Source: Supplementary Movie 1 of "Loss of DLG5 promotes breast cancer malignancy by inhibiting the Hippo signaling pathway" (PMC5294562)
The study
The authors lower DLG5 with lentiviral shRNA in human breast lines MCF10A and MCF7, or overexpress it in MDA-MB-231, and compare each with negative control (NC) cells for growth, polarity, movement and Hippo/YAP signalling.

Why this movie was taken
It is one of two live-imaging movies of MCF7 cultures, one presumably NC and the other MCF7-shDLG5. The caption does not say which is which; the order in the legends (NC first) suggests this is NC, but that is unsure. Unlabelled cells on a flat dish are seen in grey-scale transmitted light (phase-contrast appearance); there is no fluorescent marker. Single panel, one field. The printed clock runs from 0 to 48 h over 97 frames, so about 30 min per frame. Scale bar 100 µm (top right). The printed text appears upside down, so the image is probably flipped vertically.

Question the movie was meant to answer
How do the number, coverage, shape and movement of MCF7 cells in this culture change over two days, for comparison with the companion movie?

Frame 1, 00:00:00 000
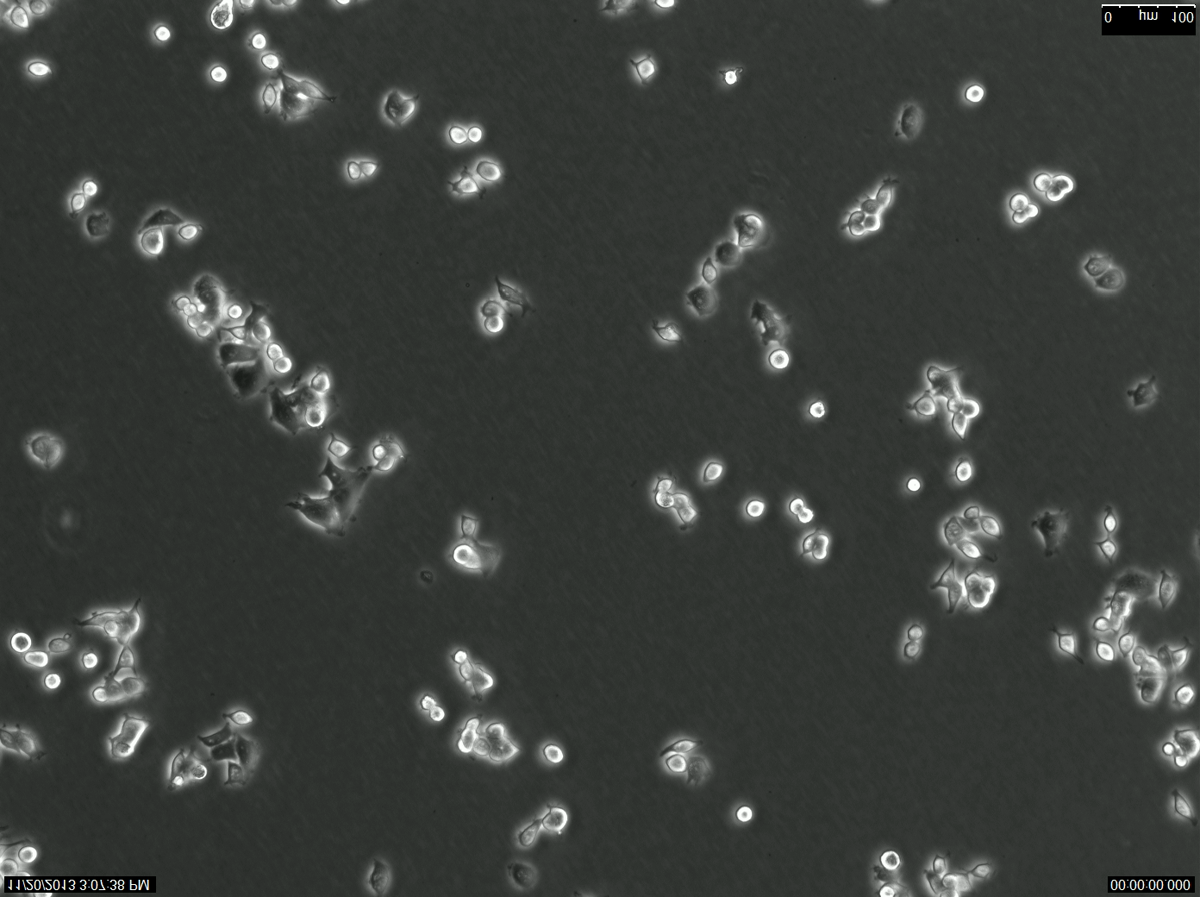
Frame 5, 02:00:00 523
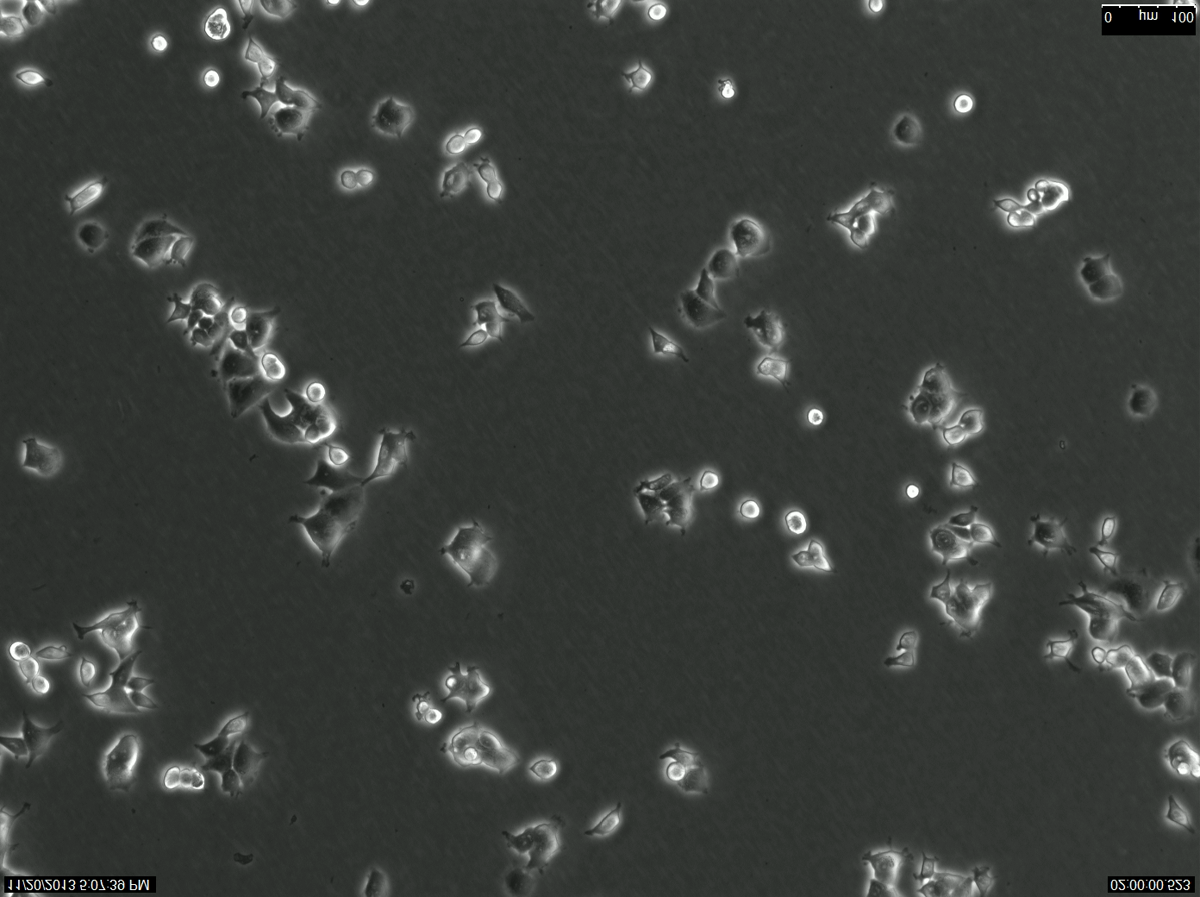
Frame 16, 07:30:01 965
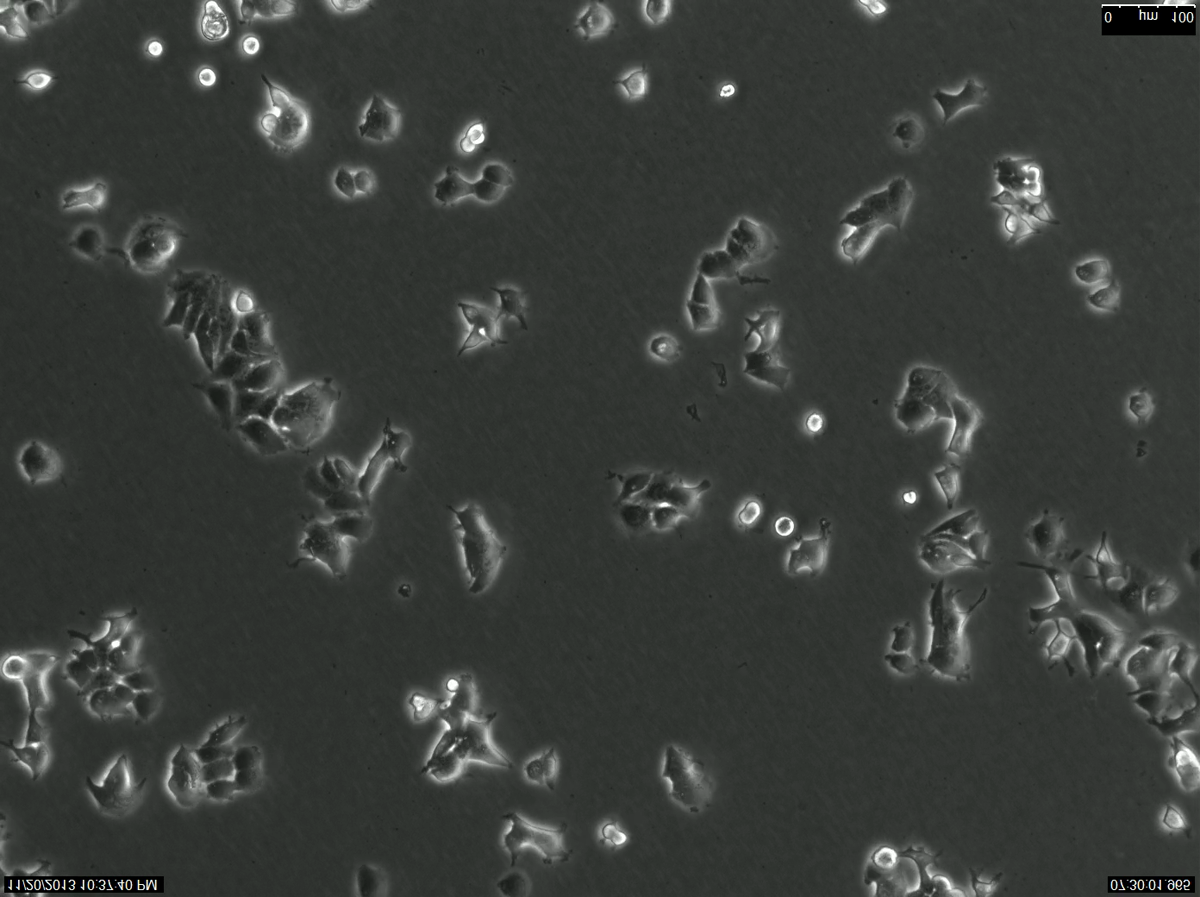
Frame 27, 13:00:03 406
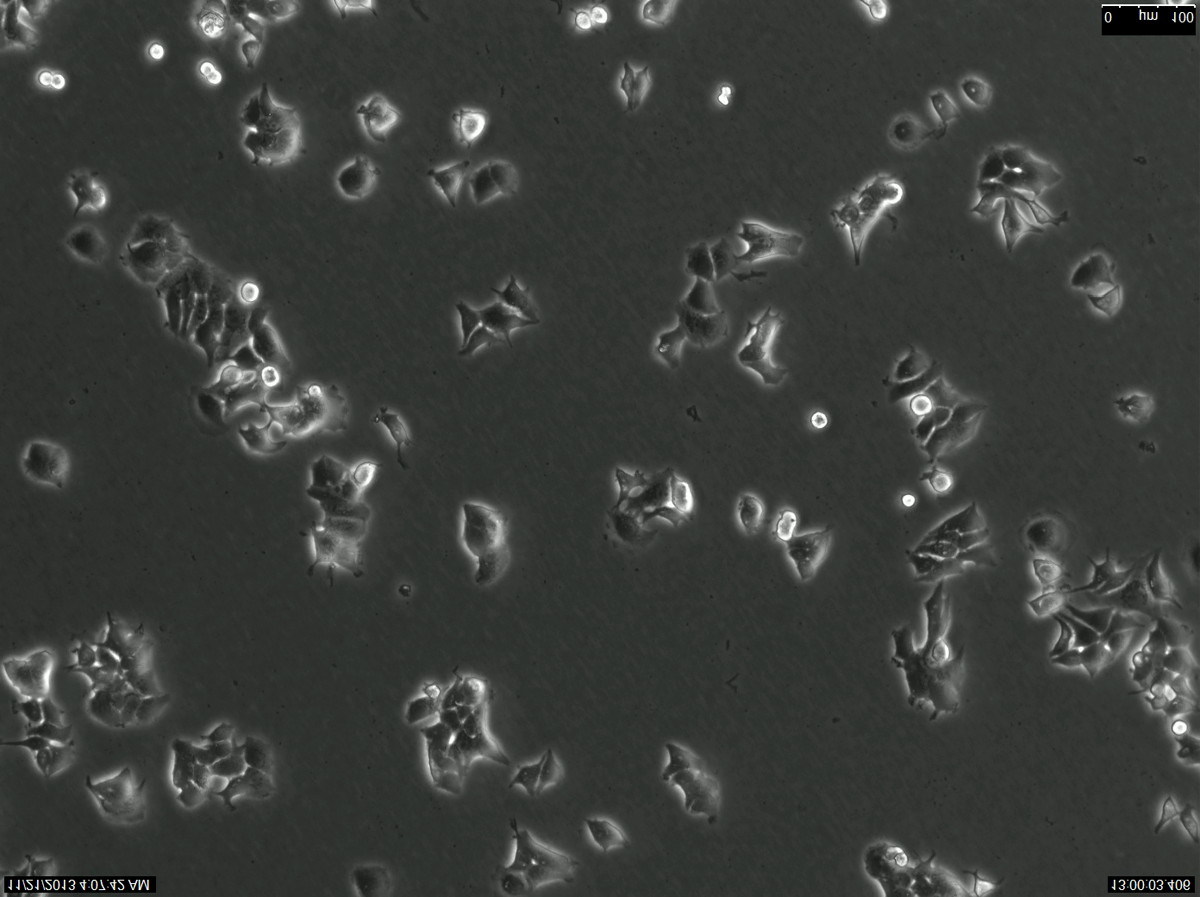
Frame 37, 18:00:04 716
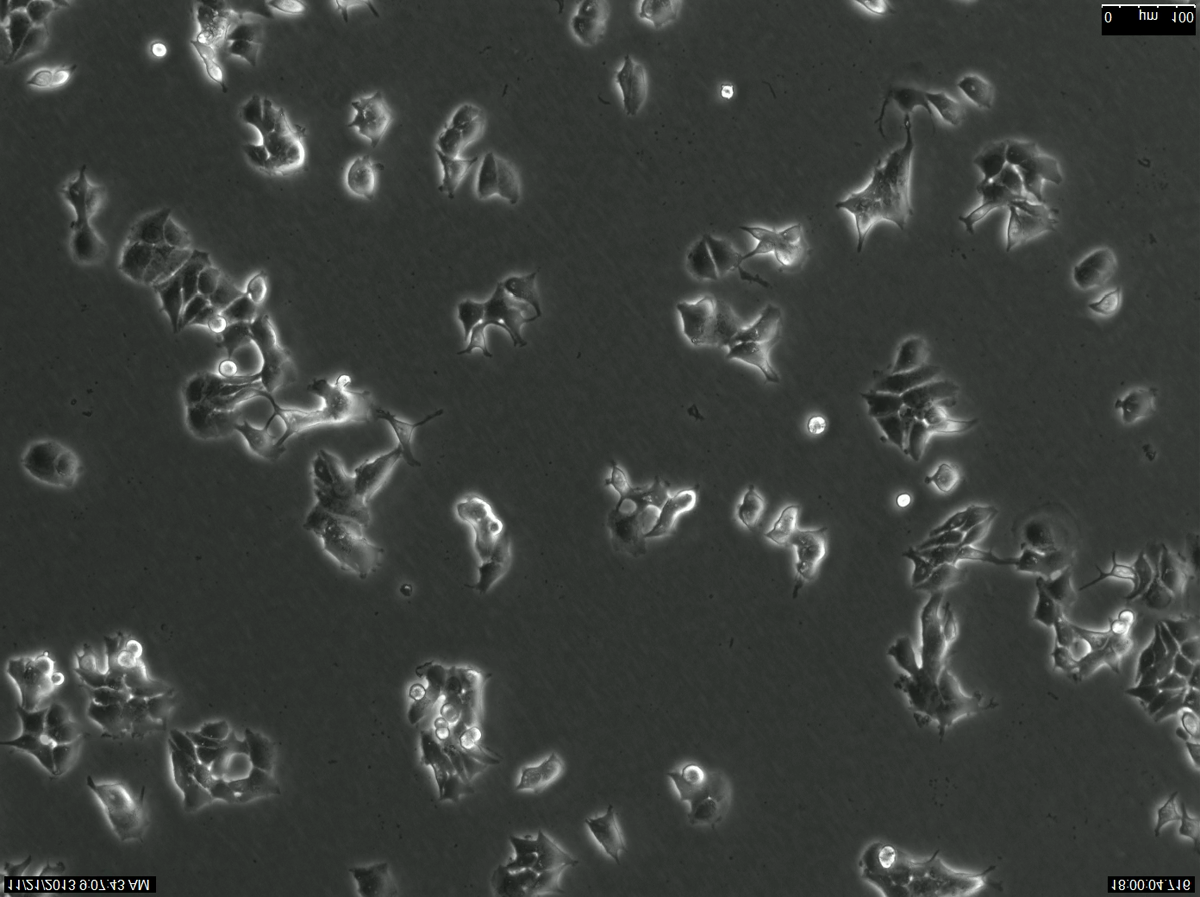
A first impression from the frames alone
Two isolated doublets lose their inner border within hours of each other and become single-outlined bodies. Seen: the dim doublet keeps a clear waist from 0 to about 8 h. By about 9.5 h it has one smooth outline and keeps it until it rounds near 19-20 h. The brighter doublet beside it is two-lobed to about 7.5 h, a single ellipse at 8 h, one bright round body from about 9.5 to 15 h, and flattens near 16 h. Ordinary daughters should spread apart or keep a visible border, so the loss of two borders late and at similar times is unusual. Inference: candidates are late failure of cytokinesis, cell-cell fusion, one cell enclosing the other (entosis, known in MCF7), or one cell lying over its sister. The notes mention a faded border in the dim body only and do not consider cell-in-cell, which would give a different explanation for the later multi-lobed division.

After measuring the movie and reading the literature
Touching cells hide their border, not merge
Two pairs of breast cancer cells in the control movie seem to merge into single bodies, but each is later seen to hold at least two cells, so the shared border was most likely hidden where the cells press together or overlap.

No label or depth exists in this movie, so membrane continuity cannot be tested directly, and two control pairs below rest on eye because my border score failed on them.

The first reader saw two pairs of control MCF7 cells lose their inner border. By eye both do; the loss is measured in one. In the dim pair a bright contact line scores 15.7 at 7 h, about 2 at 9 h and background level by 11 h; a second score falls more slowly. The outline grows smoothly and no cell leaves. In the bright pair one cell appears to climb over the other at 7.5 h, and one bright rounded body with a thin rim on its left follows until about 15 h. Focus and stage are steady.

What follows favours separate cells. The dim body's left part has split at frame 42 while its right part has not; the right rounds at 43 and splits at 44. Nuclei sharing one cytoplasm would be expected to divide together. About 20 h later three of the expected four progeny split one at a time inside one strip-like outline. The bright body opens into two at 18 h with no furrow seen, though an unseen division is not excluded.

Three control pairs show how a border can fade. One, whose birth is seen, has a faint border at frames 39-45, then a round cell against a broad unrounded body; one score falls, the other barely. Another shows its border, loses it and shows it again without rounding, but neither score follows this. A Movie 2 pair looks like one body at frames 27-40 and shows a bright border again at 41-43; its score dips without reaching background. In all, 5 of 5 pairs, chosen by eye, later show at least two units. This gives no rate and no cause.

Of the reader's candidates, one cell against or over its partner is best supported. Fusion and failed cytokinesis are less likely. Entosis is published for adherent MCF7; its vacuole is not resolved here, but a brief episode with escape cannot be excluded for the bright pair. That the pairs are sisters is inferred, and two events near 8 h do not show a shared trigger.

The paper uses the movies for growth and mobility only. Fig 2C shows this field as NC, too small to judge. The finding is an imaging limit plus ordinary contact, useful mainly as a warning against calling fusion from unlabelled outlines.

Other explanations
Late cytokinesis failure or cell-cell fusion: about 7% for the dim pair, less for the bright. For: measured loss of the border, one smooth outline, four lobes at the next division. Against: the two sides cleave about 1 h apart (2 frames), where nuclei in one cytoplasm usually divide together (established knowledge; no binucleate cell was available here as a control); progeny later cleave singly; the bright pair shows two bodies with no division seen.
Transient cell-in-cell (entosis): about 4% for the dim pair, 10% for the bright. For: known in adherent MCF7 (PMC5624876, PMC5505699), and the bright body has a thin left rim at frames 25-31. Against: no large vacuole or enclosed round cell is resolved; in the dim pair both units sit at the outer edge and cleave. 4 of 13 inner cells escaped in PMC5624876, so escape in the bright pair is possible.
Bright body was one cell that divided unseen at frames 33-37: not excluded, about 10% for that pair; two dark areas are already visible at 35-36 and it was round for 7 h, long for a normal mitosis.
Right-pair control misread, the broad body at 46 being a retracting tail of one rounding cell: possible; it stays broad and is still present at 49-52.
One cell leaving or dying: not supported in the dim pair (smooth area, later units).
Focus, drift or splice: rejected (Movie 2 shifts at most 0.2 px over frames 26-28 and 40-41).
A shared trigger for both pairs near 8 h: only 2 events, and other pairs fade at other times.

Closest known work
Nearest: PMC5505699 (passages opened): adherent MCF7 undergo mitotic entosis under basal conditions, by time-lapse. Same line on a dish; there a mitotic cell is internalised by a neighbour, while here both members of the dim pair later cleave at the outer edge.
PMC5624876 (passages opened): entosis in adherent MCF7 at 1.5-2%, round inner cell in a large vacuole, crescent outer nucleus, 4 of 13 inner cells exited. Those signs are not resolved here.
PMC5364506 (passages opened): phase-contrast halo distorts object edges; a general imaging limit, not this case.
PMC6303304 (passages opened): sister cycle times correlate in leukaemia cells (r 0.85, mean difference 2.3 h); a 1 h stagger between two separate sisters would be ordinary. Different cell type.
PMC4284674, PMC9730121, PMC7349700: search results only.
Left as new: nothing of biological weight, only this particular example of a hidden border.

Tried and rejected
Outline, waist and area tracking worked only for the dim doublet to frame 27; the bright and right pairs merged with neighbours. The waist ratio stayed 0.91-0.98 in the dim pair even when two lobes were obvious, so it cannot detect merging. A single-cell interior control for the row score was usable only at frames 9-12 (1.4-2.0); from frame 16 it reads 4-17 as that cell rounds and changes, so only background is used as the floor. Line-search score in the right pair, fixed-centre and auto-centred scores in the (1090,270) pair: did not separate visible from faded borders. Dark-left, bright-right shading as a sign of two cells: 54-91% of bodies in the main movie and 59-85% in Movie 2 are brighter on the right, so it is not evidence. Half-body brightness rises on the left at frame 42 (204) and on the right at 43-44 (222, 231), in step with the staggered cleavage, but the right was already 217 at 41. Other Movie 2 pairs were too bright or crowded to read.

